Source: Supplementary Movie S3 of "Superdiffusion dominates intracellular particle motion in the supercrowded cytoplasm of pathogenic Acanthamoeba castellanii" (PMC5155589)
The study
The authors film living A. castellanii trophozoites, a free-living and pathogenic amoeba, on a culture surface, track endogenous particles (vesicles, vacuoles, granules) and ask how cell locomotion, actin, microtubules and myosin II relate to their motion.

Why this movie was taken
It shows one amoeba in one of the paper's conditions. The caption does not say which: untreated, blebbistatin (myosin II inhibitor; filmed right after addition or about 1 h later), 5 µM latrunculin A (blocks actin polymerization) or 40 µM nocodazole (blocks microtubule polymerization). File order suggests a drug series, perhaps the later blebbistatin recording, but this is unsure. Single panel, phase contrast, no fluorescent marker; the bright halo around the cell comes from its thickness. The green strip at the right edge is not explained and is probably a video artefact. Recordings were made at 80-99 frames per second for at least 30 s; the playback speed and exact timing of this file are not given. Scale bar 10 µm.

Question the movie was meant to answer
Do the cell and the particles inside it move in this condition, and if so, how?

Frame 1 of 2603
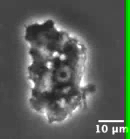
A single Acanthamoeba trophozoite is attached and spread over roughly 25 by 40 µm, with its cytoplasm crowded with organelles. The nucleus is the pale disc with a dark centre, its single large nucleolus. Next to it lie several compact bright bodies 2-3 µm across, probably vacuoles or refractile granules, and paler, irregular areas that may be larger vacuoles; no contractile vacuole can be identified with confidence.

In untreated amoebae, actin polymerization pushes out pseudopods and fine acanthopodia, while myosin II contracts the cortex and helps retract the rear. The resulting cytoplasmic flow carries particles, and motors can also haul them along microtubules or actin. The experiment asks which of these sources of motion remain in this condition, which the caption does not name.

At this moment the cell is elongated and irregular rather than rounded up. One end forms a uniformly dark lobe with few visible particles, probably an organelle-poor, actin-rich pseudopod, though density or thickness could also darken it. The opposite end is thinner-looking and granular, and a small knob projects from one flank, either a protrusion or a tether left by retraction. This shape could be active or arrested, so one frame shows neither direction of travel nor which drug, if any, is acting.

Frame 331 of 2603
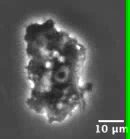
The amoeba is already shifting sideways: the flank opposite the knob spreads outward by about 1 µm along much of its length while the knob draws in by just over 1 µm. The cell's outline as a whole moves about 0.5 µm toward the spreading flank. That flank fills in a notch beside the dark lobe, and its corner near the granular end spreads too. The trailing edge has barely followed, so extension leads, driven perhaps by local actin assembly or cytoplasmic pressure, and membrane or cortical tension could be drawing in the knob. The dark lobe's tip does not advance, which weakens my reading of it as an active leading pseudopod.

Inside, the nucleus drifts about 0.6 µm and becomes oval, probably deformed by surrounding cytoplasm, though tilting could contribute. The lone bright body shifts slightly the same way, while one of the paired bodies moves nearly 1 µm toward the nucleus and a vacuole-like body moves over 1 µm toward the granular end. These differing directions argue against simple whole-cell drift, but do not separate local flow from motor transport or passive jostling, nor identify the drug.

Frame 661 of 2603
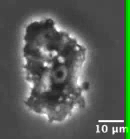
The amoeba's leading flank keeps spreading, and its interior follows as a loosely coupled mass. The flank opposite the knob advances by about 1 µm more, while the nucleus and the lone bright body beside it move about 0.7-0.8 µm the same way and the knob just over 1 µm. The pointed corner of the trailing flank barely moves and the edge nearer the knob draws in by less than 1 µm, so protrusion still runs ahead of withdrawal. The outermost point of the dark lobe and the edge of the granular end hold, so this is not stage drift. Cytoplasm flowing into the advancing side fits better than independent hauling of each organelle, although whether actin assembly, cortical contraction or passive tension drives it is unclear.

Motion is not uniform: the paired bodies lag, while a vacuole-like body near the granular end travels about 1.5 µm, closer to that end. The lone bright body gradually resolves into two lobes, probably overlapping organelles sliding apart, though fission or a focus change is possible. The dark lobe also fills out a shallow notch beside its tip by nearly 1 µm, so its margin is beginning to spread. The outline's centre shifts a further 0.5-0.7 µm, which is sideways crawling but does not identify the drug.

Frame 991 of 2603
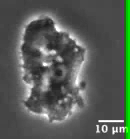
The amoeba goes on crawling sideways, and the dark lobe now joins the advance. The flank opposite the knob moves out by about 1 µm, with the bulge spreading toward the granular end, and most of the dark lobe's broad margin pushes forward by roughly 0.5-1 µm, which smooths its outline. A faint fringe at its front may be a thin protrusion. This partly restores my reading of the lobe as an active pseudopod. The trailing flank begins to draw in, by about 0.5-1 µm around its pointed corner, while the knob follows by 1.3 µm and the edge of the granular end scarcely moves.

The nucleus moves about 0.6 µm toward the bulge and the dark lobe, and the bright bodies beside it follow by 0.3-0.9 µm. This shared displacement favours bulk flow or a deforming gel, perhaps driven by cortical tension, pressure or remaining actin assembly. Small granules near the granular end rearrange independently, and the pale vacuole-like body below the nucleus, already visible at the start, sharpens and then fades, probably by crossing the focal plane. The twin-lobed bright body closes into a continuous bar and then brightens at one end, which weakens the fission interpretation. No drug can be assigned.

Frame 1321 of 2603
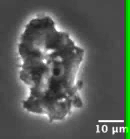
The amoeba continues to crawl sideways, but its leading flank now advances as two swellings instead of one front. Each moves out about 1 µm, while the stretch of edge between them holds still and becomes an indentation, probably where adhesion or a stiffer cortex restrains it. On the opposite flank the pointed corner, the knob and the nearby flap each draw in by about 1 µm, so withdrawal has caught up with extension. The nucleus follows by nearly 1 µm and the outline's centre by about 0.7 µm.

Nearby organelles do not travel together. The paired body farther from the nucleus shifts over 1 µm toward an almost stationary pale neighbour. It lengthens first and then brightens at its far end, so part of this step could be two overlapping bodies trading brightness. The bar-shaped body compacts and shifts over 1 µm toward the dark lobe, while the paired body next to the nucleus barely moves. Shear within a deforming cytoplasm could explain this, though motor transport or rotation remains possible.

The dark lobe's margin gains about another 0.4 µm and the fringe along its front is clearer, which strengthens the case for a thin protrusion. If actin drives it, some polymerization survives, but the fringe alone cannot show that.

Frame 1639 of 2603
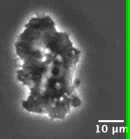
The amoeba's trailing flank now withdraws at least as fast as its leading flank advances, so the cell body moves as a unit, by nearly 1 µm. The twin swellings each gain just over 1 µm and the indentation between them stays put. On the opposite flank, the pointed corner draws in by about 1.5 µm and the knob by about 1 µm. The edge of the granular end starts to retreat, by about 0.5 µm, while the dark lobe's front gains little. Cortical tension or residual actomyosin contraction could be pulling the trailing side in.

The pale organelle below the nucleus travels 2-3 µm from the knob's side toward it and sharpens into a compact bright body. Because the nucleus shifts only about 0.3 µm, bulk drift alone cannot explain this. Local flow or motor transport could, while the brightening probably reflects a rise into focus or rounding up.

The paired body farther from the nucleus stays nearly still, then slips about 1 µm toward the swellings within roughly 100 frames late in the interval, perhaps released from a restraint. The compacted bar-shaped body beside it moves nearly 1 µm toward the dark lobe. None of this identifies the drug.

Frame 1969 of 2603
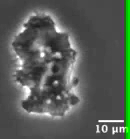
The amoeba's crawl gains a stronger lengthwise component, because the granular end now withdraws in earnest. Its edge retreats by about 1 µm, roughly twice the previous step, and organelles near it shift the same way: the bright body toward the knob's side and the one below the nucleus each move just over 1 µm, obliquely toward the dark lobe and the swollen flank. The nucleus follows by nearly 1 µm, mostly lengthwise, while the front of the dark lobe stays almost put.

The swelling nearest that lobe sharpens into a corner about 1 µm farther out, and by the end short, fine bristles fringe the other swelling. On an advancing edge these are more likely acanthopodia than retraction fibres. The opposite corner draws in by about 1.5 µm. This coordination fits crawling in which tension pulls in a weakly attached rear, perhaps through residual actomyosin contraction.

The compact bright body nearest the swollen flank outpaces the nucleus, travelling nearly 2 µm, while its neighbour dims late and a pale body near the rear sharpens, probably through focus changes. Differential flow or transport could cause this spread; the drug remains undetermined.

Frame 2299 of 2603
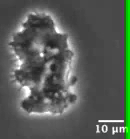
The amoeba continues its oblique crawl, and the fine projections on its advancing flank become more prominent. The corner nearest the dark lobe narrows into a spike reaching just over 1 µm farther, and the bristles fringing the other swelling grow clearer. In A. castellanii, loss of actin filaments goes with retraction of acanthopodia (in virus-infected cells, PMC9769910), so extending projections weaken the case for a complete actin block, although thin phase-contrast outlines cannot prove actin assembly. On the trailing flank, the pointed corner withdraws about 1.5 µm and blunts while the knob draws in by nearly 1 µm. The granular end keeps retreating, by about 1 µm, and the nucleus follows by just under 1 µm.

Organelles still slip past one another. The elongated bright body next to the nucleus, one of the original pair, moves nearly 2 µm until it abuts a pale neighbour, while the compact bright body nearest the swollen flank hardly shifts. The body below the nucleus moves about 1 µm with the bulk and fades progressively until almost lost, probably by leaving focus. Vacuole emptying is possible, but no swelling or discharge is visible.

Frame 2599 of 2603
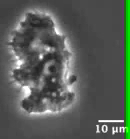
The amoeba ends the movie still crawling, with its trailing side withdrawing faster than its leading flank advances. The corner near the dark lobe draws in by just over 1 µm, the rear corner by about 1 µm and the granular end by 0.7-0.8 µm, while the opposite spike and bristled swelling gain only about 0.5 µm or less. The cell's spread area therefore shrinks slightly. The inner edge of the indentation between the swellings holds, probably as an adhesion or stiff cortex.

The nucleolus moves about 0.6 µm, partly toward the advancing flank and partly back toward the granular end, and the compact bright body nearest the swollen flank moves nearly 1 µm toward that end too. Their shared reversal, while the granular end itself comes forward, suggests local backflow or compression of the mid-cell cytoplasm, though transport of the bright body is possible. The elongated body and the pale neighbour it had reached now show as two spots, the neighbour brightening as the other dims, which fits two organelles lying side by side at changing focus. The body below the nucleus steadily reappears at nearly the same place, so its earlier fading was probably a focus change, not emptying.

Cell and particles therefore both move in this condition. The persisting bristles and remodelling argue against complete actin arrest, but cannot distinguish untreated, blebbistatin or nocodazole.

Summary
An amoeba crawls by extending and attaching its front while freeing its rear, and its deforming cytoplasm carries the organelles. In other studies, actin assembly drives extension and myosin II helps retraction. At frame 1 this cell was spread, with an organelle-poor dark lobe and a trailing knob. It was moving from the start: by frame 661 the flank opposite the knob had advanced about 2 µm and the nucleus was following, while the trailing corner had barely moved. The dark lobe's margin joined the advance by 991, the leading flank had split into two swellings by 1321, and the granular end was withdrawing by 1639. Fine bristles fringed the advancing side from 1969. Late on, withdrawal outran advance.

Overall, the outline's centre moved about 6 µm at a nearly constant pace and the nucleolus over 4 µm. The swellings advanced 6-7 µm, the trailing flank drew in 5-8 µm, the knob 8 µm and the granular end about 4 µm. The dark lobe's broad front gained 2-3 µm, although its original tip gained under 1 µm. If every recorded frame was kept, the movie lasts 26-33 s and the cell moves roughly 11-14 µm/min.

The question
Partly answered. The cell moves: frames 1, 1321 and 2599 show net sideways and oblique displacement, with opposite flanks advancing and withdrawing while parts of the edge stay fixed, which rules out stage drift. The particles also move, mostly along with the nucleus, which fits bulk flow. They also slip past one another: the bright bodies near the nucleus regroup across 661, 1321 and 1969, and one organelle moved 2-3 µm toward the nucleus between 1321 and 1639. Local flow, motor transport and focus changes cannot be separated by eye. Among the paper's other recordings, one cell (Movie S2) shows essentially no motion of outline or particles, and another (S5) rearranges its particles while its outline stays put, so particle motion there does not need crawling. Their conditions were not given to me. Bristles at 1969-2599 argue against complete actin arrest. Successful rear withdrawal does not exclude blebbistatin, and nothing here tests microtubules, so the condition stays unidentified.

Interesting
First, two indentations, one on the trailing side beside the dark lobe and one between the lower swelling and the rear corner, move only about 0.5-1.5 µm while neighbouring edge shifts by several micrometres. They could mark adhesions or stiff cortex. I am confident they persist, but not of the cause. Interference reflection microscopy with labelled actin would test this.

Second, the knob stays compact while following the trailing flank about 8 µm. It could be a membrane tether, a uroid-like remnant or an attached particle. The movement is clear, the identity uncertain. A membrane dye with three-dimensional imaging would show whether it is continuous with the cell.

Third, the nucleolus begins central in the pale nucleus but appears off-centre by 1321 and 2599. Cytoplasmic shear might deform or rotate the nucleus, though overlapping organelles could hide part of its outline. My confidence is low. Labelling the nuclear envelope and nucleolus during crawling, with and without nocodazole, would test this.

